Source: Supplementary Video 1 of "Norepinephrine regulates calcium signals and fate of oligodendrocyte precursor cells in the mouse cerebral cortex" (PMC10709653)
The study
The authors made transgenic mice whose OPCs carry a calcium sensor and a red reporter, and image the cells by two-photon microscopy through a cranial window over the somatosensory (S1) cortex of awake adult mice. The head is fixed, but the mouse can move a floating round cage (Mobile HomeCage) with its feet.

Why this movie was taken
It records one cortical OPC in an NG2-GC6f;tdT mouse while the animal behaves freely, with no drug. Top left: cytosolic GCaMP6f, pseudocoloured, brighter when calcium rises. Top right: a changing map of active calcium microdomains (CaMs, small regions where software detects calcium events) over a fixed average image of tdTomato (grey), which does not report calcium. Bottom: mouse position in the cage (grey circle), its speed (mm/s), and the number of active CaMs over time. Acquired at 5.1 frames/s and played at 75 frames/s; the printed clock runs from 0 to about 588 s. Scale bar 10 µm.

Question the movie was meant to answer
Where and when does calcium change in the OPC, and is there any relation to the mouse's locomotion?

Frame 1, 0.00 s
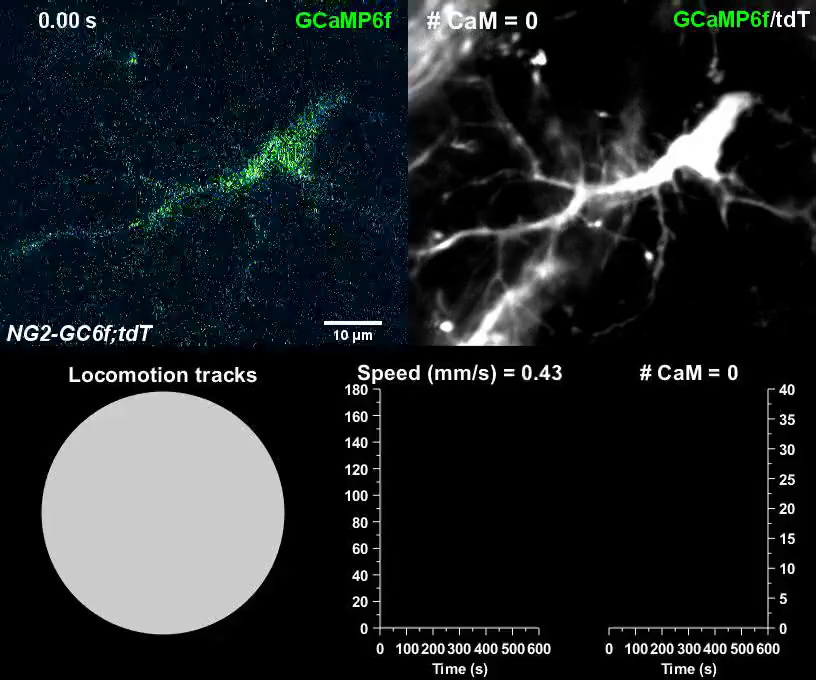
An oligodendrocyte precursor cell (OPC) sits in the somatosensory cortex of an awake mouse. Its elongated soma gives off a thick primary process that forks into thin branches, as the averaged tdTomato image shows. Other tdTomato-positive structures lie nearby, probably parts of neighbouring OPCs or vessel-associated pericytes, since pericytes can also express NG2.

OPCs can divide or mature into myelinating oligodendrocytes, and their branches sample the surrounding tissue. Other work shows that they receive synapses from neurons and carry receptors for glutamate, GABA and neuromodulators such as noradrenaline. Calcium can enter through membrane channels or leave internal stores, and can stay confined to a short stretch of process, so one branch may signal independently of the soma. Locomotion raises cortical activity and arousal-linked noradrenaline release, which makes it a natural trigger to test against the cell's own spontaneous activity.

At the start the OPC appears to be at rest: no microdomain is active, and the mouse is almost still at 0.43 mm/s. GCaMP6f is dim and grainy, strongest in the soma and primary process. That pattern probably reflects more sensor-filled cytoplasm there, rather than higher calcium, and fine branches near the noise could hide small signals.

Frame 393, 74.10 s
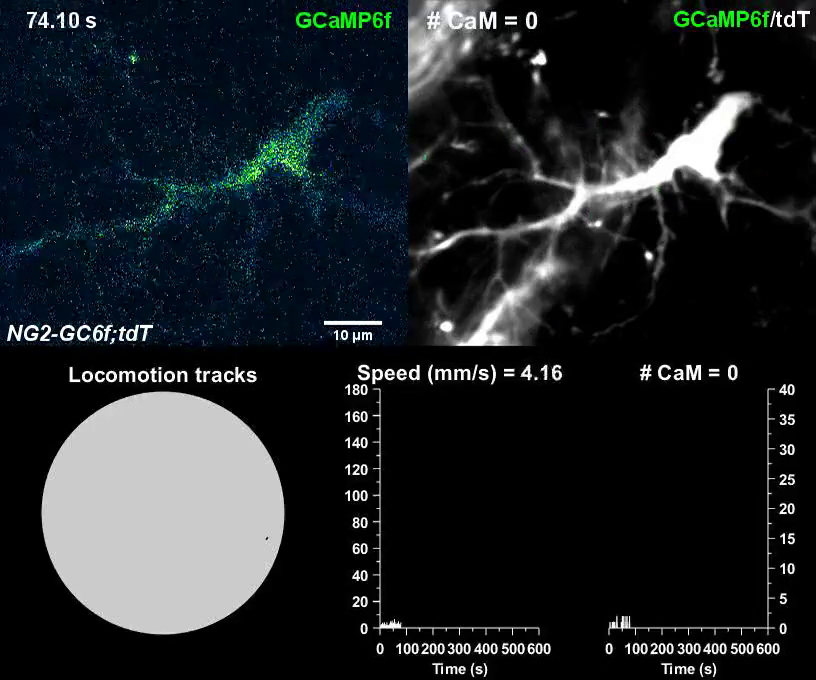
The OPC is signalling in brief, local calcium events while the mouse stays essentially in one place. Active microdomains appear only one or two at a time and soon vanish, with silent stretches between them. At about 50 s, one lies at the base of a thin branch just below the soma, and a much smaller one sits far out among the fine processes. GCaMP6f in the soma and primary process shows no sustained rise, so these events do not build into a cell-wide signal.

The animal's track stays within a tiny spot near the cage edge and speed stays at only a few mm/s, probably small postural shifts or tracking jitter. Walking is therefore not needed for this low-level activity. Sources could include brief membrane channel opening, release from internal stores or nearby synaptic input; the recording cannot separate them, and the tiniest detection could be noise. This stretch gives a quiet baseline against which to judge any later locomotion.

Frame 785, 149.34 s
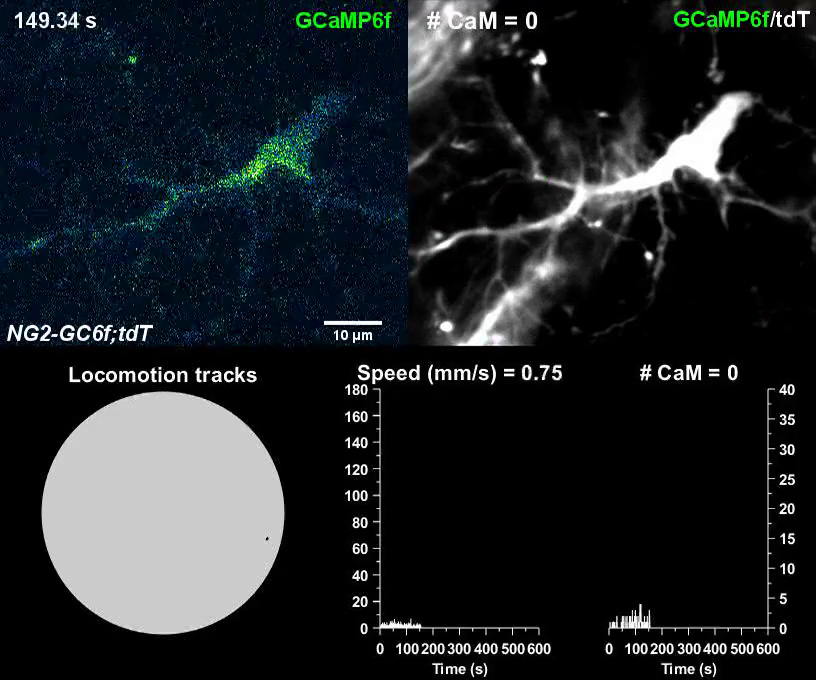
The OPC keeps signalling locally while the mouse stays put, and its activity is slightly denser than before: the microdomain count reaches about four near 110-120 s, then falls back to silence. One site recurs. A microdomain at the end of the cell body farthest from the primary process is active at 111.72 s, absent at 124.26 s and back with a similar outline at 136.80 s. That repetition suggests a local hot spot, perhaps a cluster of channels, store-release sites or active synaptic input, although slight tissue movement at the cell's edge could mimic it.

At 111.72 s a second microdomain lies on a thin branch beside the soma, with a tiny one nearby, yet GCaMP6f shows no clear rise across the soma or primary process. The cell therefore still handles calcium in separate compartments. Speed remains at a few mm/s or less and the track does not extend, so this modest increase arises without walking; unseen arousal or local neuronal activity could still contribute.

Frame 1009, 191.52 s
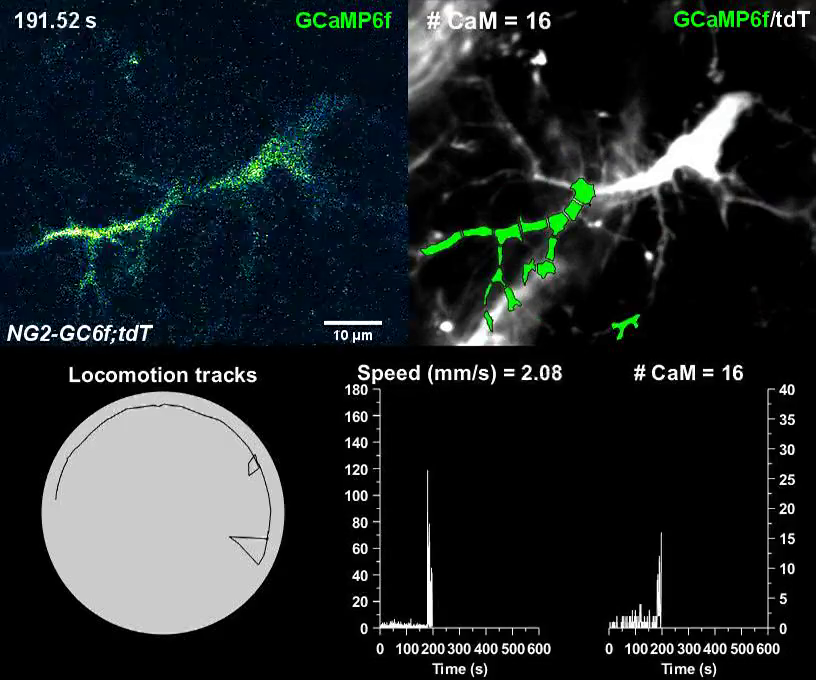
The OPC switches from sparse local events to strong calcium signalling as the mouse begins to run, in two waves that use different branches. Movement comes first: speed is already 37.75 mm/s at 173.28 s with no microdomain active, and peaks near 120 mm/s about a second later. The thin branch below the soma answers at its distal part by 175.56 s, and by 177.84 s its active stretch has extended about 15 µm inward to the branch base. By 183.54 s the distal part is active again and a process on the far side of the soma has joined, but by 189.24 s only one microdomain remains.

The mouse meanwhile moves again, at 15-26 mm/s in the sampled moments from 186.96 to 190.38 s, and the second wave follows: a side twig brightens at 190.38 s, and by 191.52 s 16 microdomains are active, mostly along the fork, one main branch and its twigs, where GCaMP6f is clearly brighter. Speed is then only 2.08 mm/s.

The soma shows no matching rise, so branches are recruited separately rather than by one cell-wide wave. A lag of seconds after each burst would fit noradrenaline acting through Gq-coupled receptors and store release, but that is a guess; neuronal input could contribute. Tissue motion alone poorly explains such selective brightening.

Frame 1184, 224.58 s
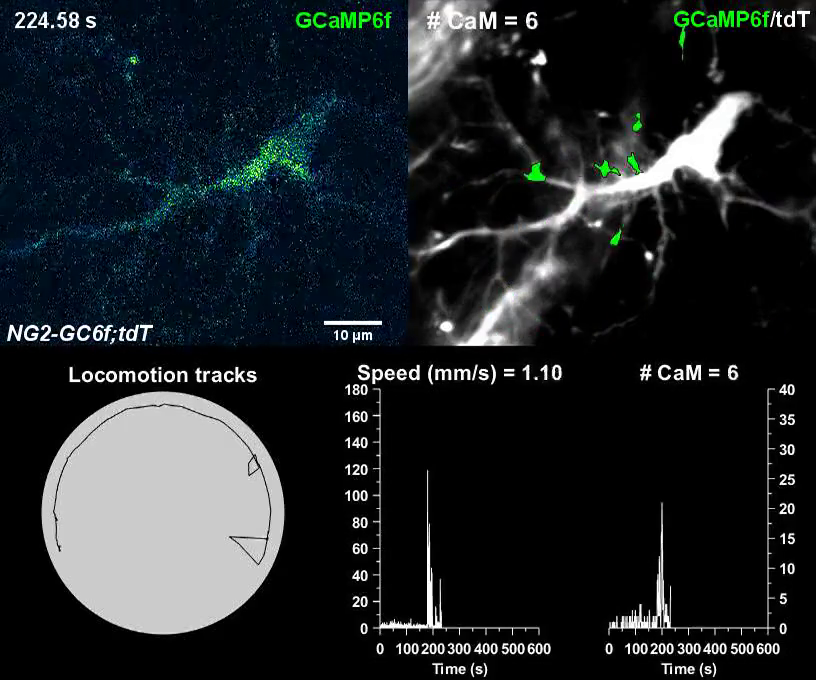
The OPC carries its first large calcium response into a third branch, clears it within seconds, then answers a shorter movement with fewer microdomains in other places. At 193.80 s the count is near its peak of about 21 because the upper fork branch has lit up, with a bright GCaMP6f spot at its base, while the main branch has already dimmed and the mouse moves at 1.03 mm/s. By 197.22 s six sites remain; the distal thin branch flares once more at 198.36 s, then only scattered sites flicker, and by 218.88 s none is active. Pumps and exchangers presumably return calcium to the stores or out of the cell. The soma shows no obvious rise.

The mouse moves on along the cage edge with a speed peak near 37 mm/s at about 220 s, yet the OPC stays nearly silent until 224.58 s, when six microdomains appear and speed is back to 1.10 mm/s. Most lie on thin twigs beside the primary process and at the base of the upper branch, while the main branch stays silent. That branch may still be refractory, but the upper branch was active almost as recently, so differing local input is at least as likely. A response again follows locomotion by a few seconds, which strengthens the link, but two bouts cannot establish cause.

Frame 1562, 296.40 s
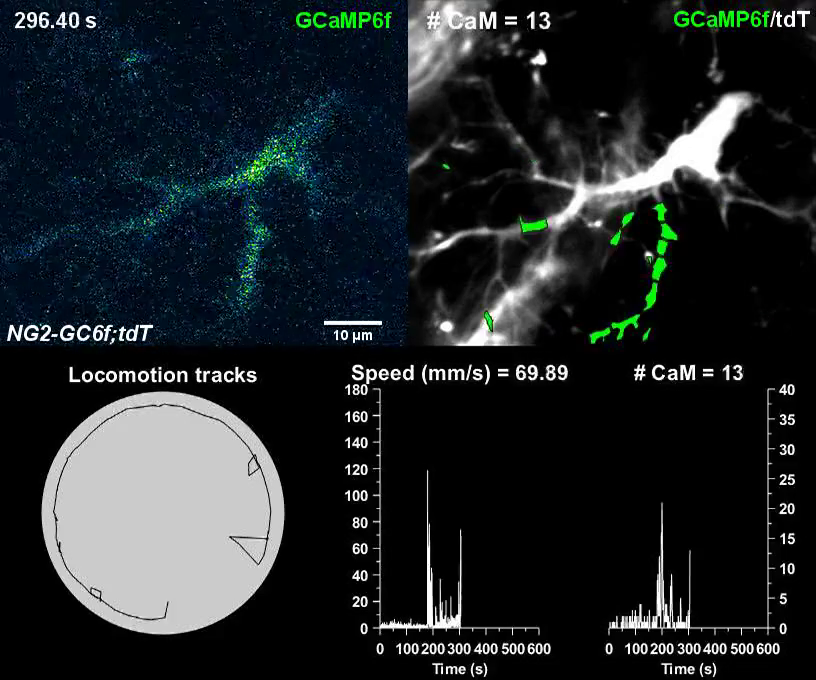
The OPC settles after its second response, gives a small answer to a minor movement, then answers a third run by activating almost the whole thin branch below the soma. The microdomain count rises to nine at 228.00 s, including the distal thin branch, and is zero by 237.12 s. A speed peak near 20 mm/s at about 241 s leaves the cell quiet, but one near 23 mm/s just before 259.92 s is followed by three to five microdomains on the upper fork branch. They include the branch-base spot active at 224.58 s, so this local hot spot is reusable, and even slight movement may engage it.

The mouse then runs on along the cage edge. A speed of 34.96 mm/s at 288.42 s brings only two or three microdomains; faster running, 50.47 mm/s at 294.12 s, is followed by four at 295.26 s and 13 at 296.40 s. Activity in the thin branch begins midway along it and soon occupies most of its length, and GCaMP6f brightens clearly there while the soma shows no matching rise. Its repeated early recruitment suggests a particularly sensitive branch, perhaps rich in receptors or stores, or near active inputs. One patch also returns on the main branch, so any refractoriness there is not lasting. The cell looks blurred at 294.12 s, so running does shift focus, but that would hardly brighten one branch alone.

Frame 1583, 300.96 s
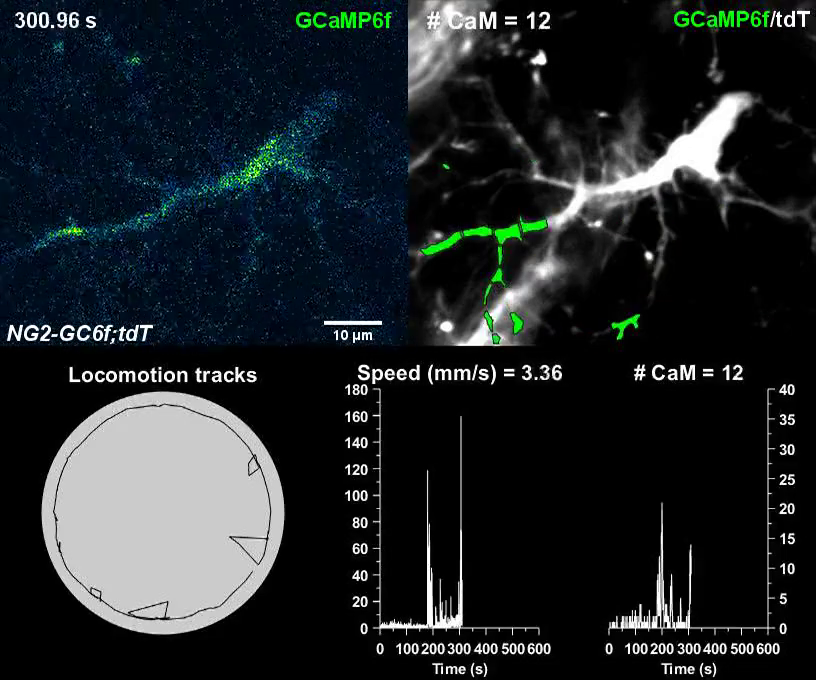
The OPC hands its calcium response from one branch to another within about 4 s, repeating the order of the first run. The mouse's speed peaks near 160 mm/s just after 296.40 s. At 297.54 s only the thin branch below the soma is active; by 298.68 s its activity is breaking up while microdomains appear on the main fork branch and its side twig. By 300.96 s they line a long stretch of that branch, with a bright GCaMP6f spot farther out, and the thin branch keeps only a distal patch.

Segments switch off and on again, and the soma shows no matching rise, so a single wave travelling through the cell is unlikely. The main branch probably responds more slowly, through a different receptor mix, store release or local input. Twelve microdomains persist as speed falls to 3.36 mm/s, so calcium again outlasts the fastest running. A far-side process looks brighter at 299.82 s without a detected microdomain, so slight focus shift may contribute there.

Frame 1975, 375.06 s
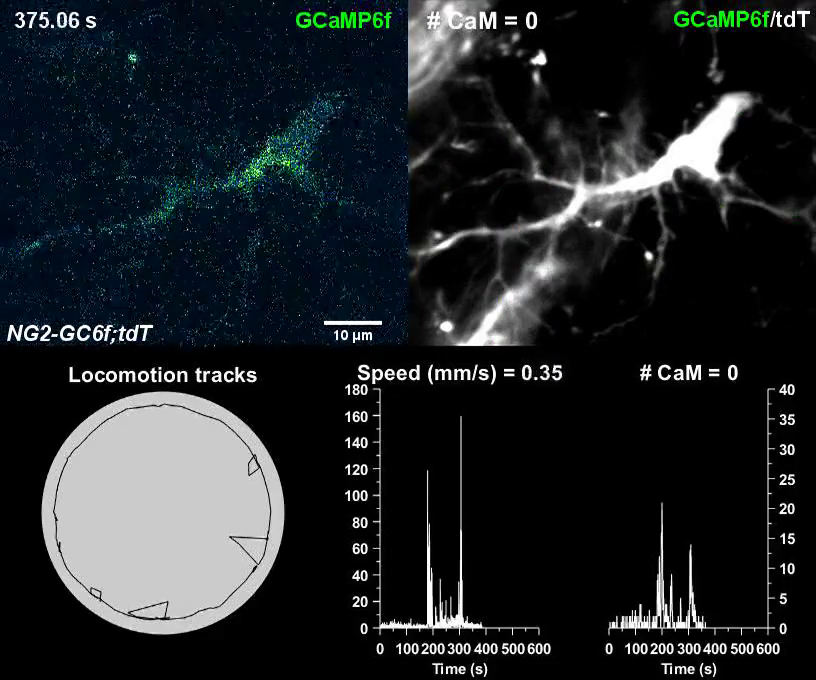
The OPC clears its third large calcium response within about ten seconds and returns to sparse local events while the mouse stays almost still. The microdomain count, which peaked near 14 around 299.8 s, is eight at 302.10 s, still mostly along the main branch. At 304.38 s activity has shifted back to the distal thin branch and the end of the cell body farthest from the primary process, and by 310.08 s one site is left. Pumps and exchangers have probably removed the calcium again. The soma shows no matching rise; its GCaMP6f has faded slowly since the start, probably through bleaching or a slow focus change.

After completing a short stretch of track the animal stays at a few mm/s or less. From 319 s most sampled moments show no microdomain, and the rest show one or two. Two lie on twigs of the upper fork at 328.32 s, and at 344.28 s the spot at the base of the upper branch fires again, so this hot spot needs no movement. A lone site far from the soma at 337.44 s was also active at 302.10 s, which makes a faint distal process more likely than noise. Reduced arousal could explain the quiet, but partly depleted stores or desensitised receptors might also lower activity. The rise and fall again follow a running bout, which strengthens the association without proving cause.

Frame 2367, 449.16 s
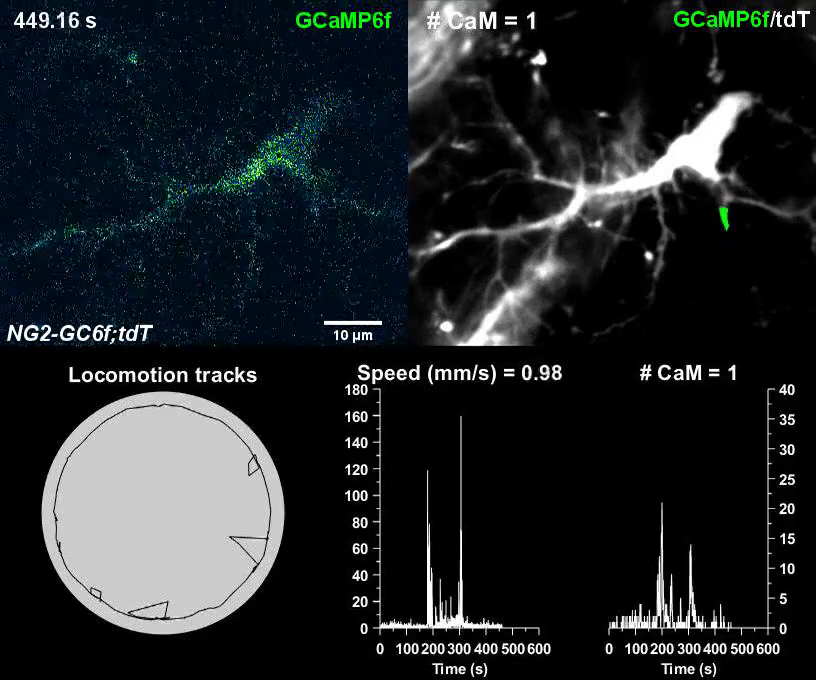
The OPC has slipped back into its resting mode of sparse, local calcium events while the mouse stays put, so its baseline activity recovers without another run. The microdomain count mostly flickers between zero and two, with a brief peak of four at 410.40 s on fine twigs near the thin branch; speed stays at a few mm/s and the track does not extend.

The active sites are scattered. At 387.60 s one lies midway along the thin branch that led both large responses, and at 449.16 s one lies on a short twig below the process on the soma's far side. A site at 424.08 s has no clear tdTomato process beneath it, but GCaMP6f flared there a second earlier, so it probably belongs to a process outside the averaged focal plane rather than to noise.

The soma and main branch show no sustained GCaMP6f rise. This recovery makes lasting store depletion or desensitisation less likely as the sole cause of the earlier quiet. Probably, local synaptic input or spontaneous store release sustains single sites; in brain slices, synaptic input can evoke calcium confined to one fine OPC process (PMC5052029). Recruiting whole branches probably needs a stronger, arousal-linked drive.

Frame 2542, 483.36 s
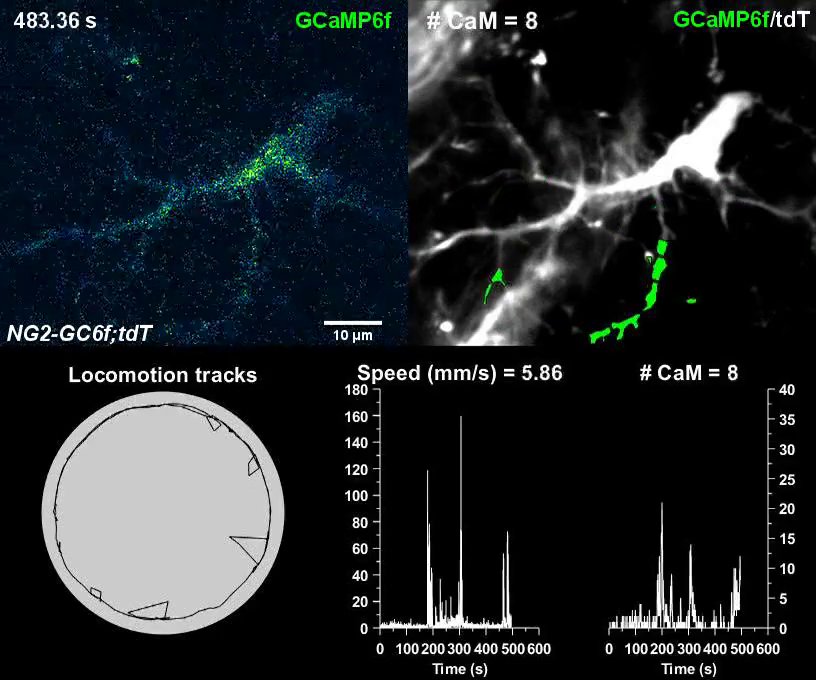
The OPC fires strongly in one branch just before the mouse moves, then gives a long, patchy calcium response around two bouts of movement. At 450.30 s sites appear on the main and upper fork branches, and at 451.44 s the far part of the main branch glows intensely, with speed still about 1 mm/s; the mouse is moving at 43.49 mm/s only by 452.58 s. Running therefore cannot have triggered this event. It may be spontaneous, or a sign of arousal rising first: in mouse cortex, noradrenergic and cholinergic axon activity increases before walking starts (PMC5105162).

The speed peaks near 56 mm/s at about 455 s, but the count stays at two or fewer until it reaches six at 459.42 s and ten at 460.56 s. It then falls to three and recovers to eight at 466.26 s before the next bout, which peaks near 73 mm/s at about 469.7 s. The largest count, 12, comes at 482.22 s with speed at 1.11 mm/s, when the whole thin branch below the soma is active.

The upper fork branch leads after the first bout, the main branch base joins briefly at 467.40 s, and the thin branch is active mainly distally until 479.94 s. The soma shows no matching rise. Movement therefore seems to raise the chance of signalling for tens of seconds rather than trigger each event, while local receptors, stores or inputs probably select the branch. Some sites overlie a neighbouring tdTomato-positive structure and may belong to another cell.

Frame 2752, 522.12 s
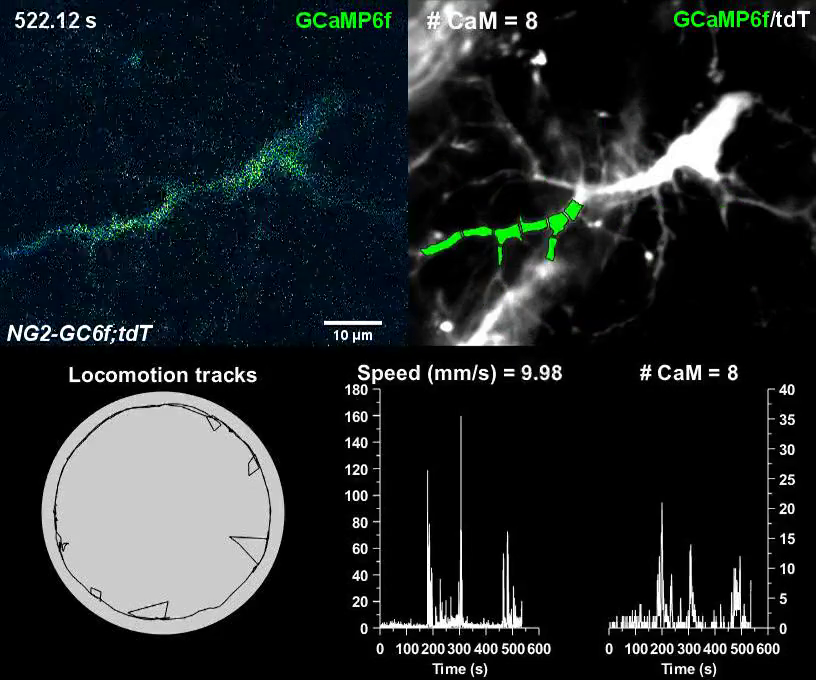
The OPC ends its patchy response abruptly, gives only a weak reply to one movement, then answers a slower one with its main fork branch. The count drops from eight at 483.36 s to one at 484.50 s. A small local movement peaks near 31 mm/s at about 491 s; two microdomains appear beside the primary process during it, and four at 497.04 s, one on the short twig below the far-side process and others on or near a side twig of the main branch. One or two sites come and go until 508 s, and then none is active until 522.12 s. This reply is no larger than the cell's best activity while the mouse was still.

Between 516.42 and 522.12 s the mouse starts to move again, with speed reaching only about 20 mm/s, and by 522.12 s eight microdomains run from the fork along the main branch and into two side twigs, where GCaMP6f brightens. Response size therefore does not simply follow speed. The weak reply came soon after a long response, so receptors or stores may still have been recovering, or arousal may have differed. The main branch now fires while the thin branch is silent, so the earlier order, thin branch first, is not fixed. The thin branch and soma look fainter, so slight focus shift may exaggerate the contrast.

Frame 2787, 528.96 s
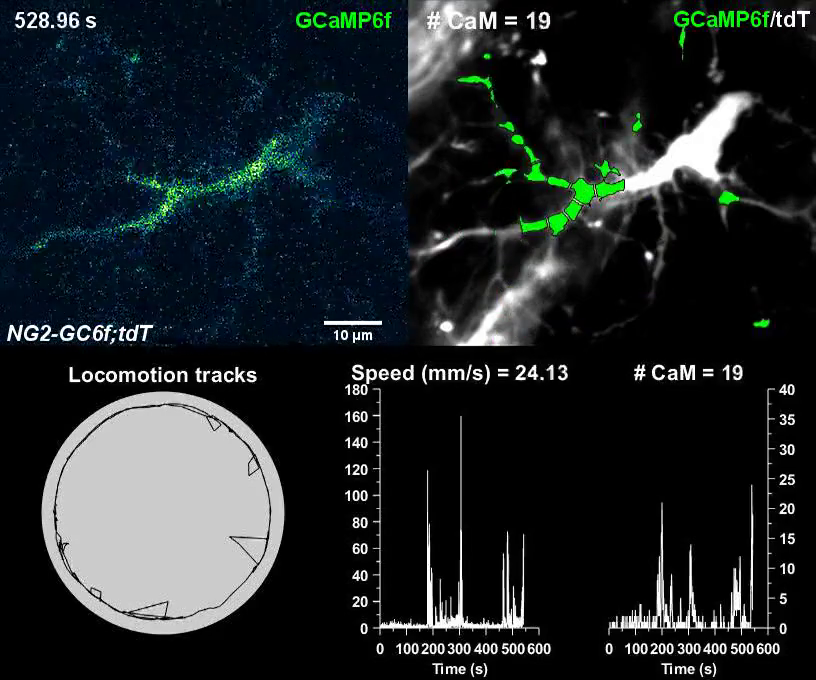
The OPC produces its densest calcium response so far, in two surges that recruit different branches as the mouse runs in bursts. Main-branch activity spreads into the fork and a side twig, then the thin branch below the soma joins, reversing its earlier lead. There the active stretch starts distally at 524.40 s, extends toward the soma by 525.54 s, when 23 microdomains are active, and remains only in the part nearer the soma by 526.68 s. This inward shift, also seen at the start of the first run, could be store release passing inward, or separate sites firing in sequence.

The count falls to five at 527.82 s, then reaches 19 as speed peaks near 70 mm/s just before 528.96 s. Now the upper fork branch lights up, with bright GCaMP6f at the fork and along the primary process toward the soma. No microdomain is detected in the soma, so it still seems partly isolated. About 30 s after the weakly answered movement, the OPC is evidently fully responsive.

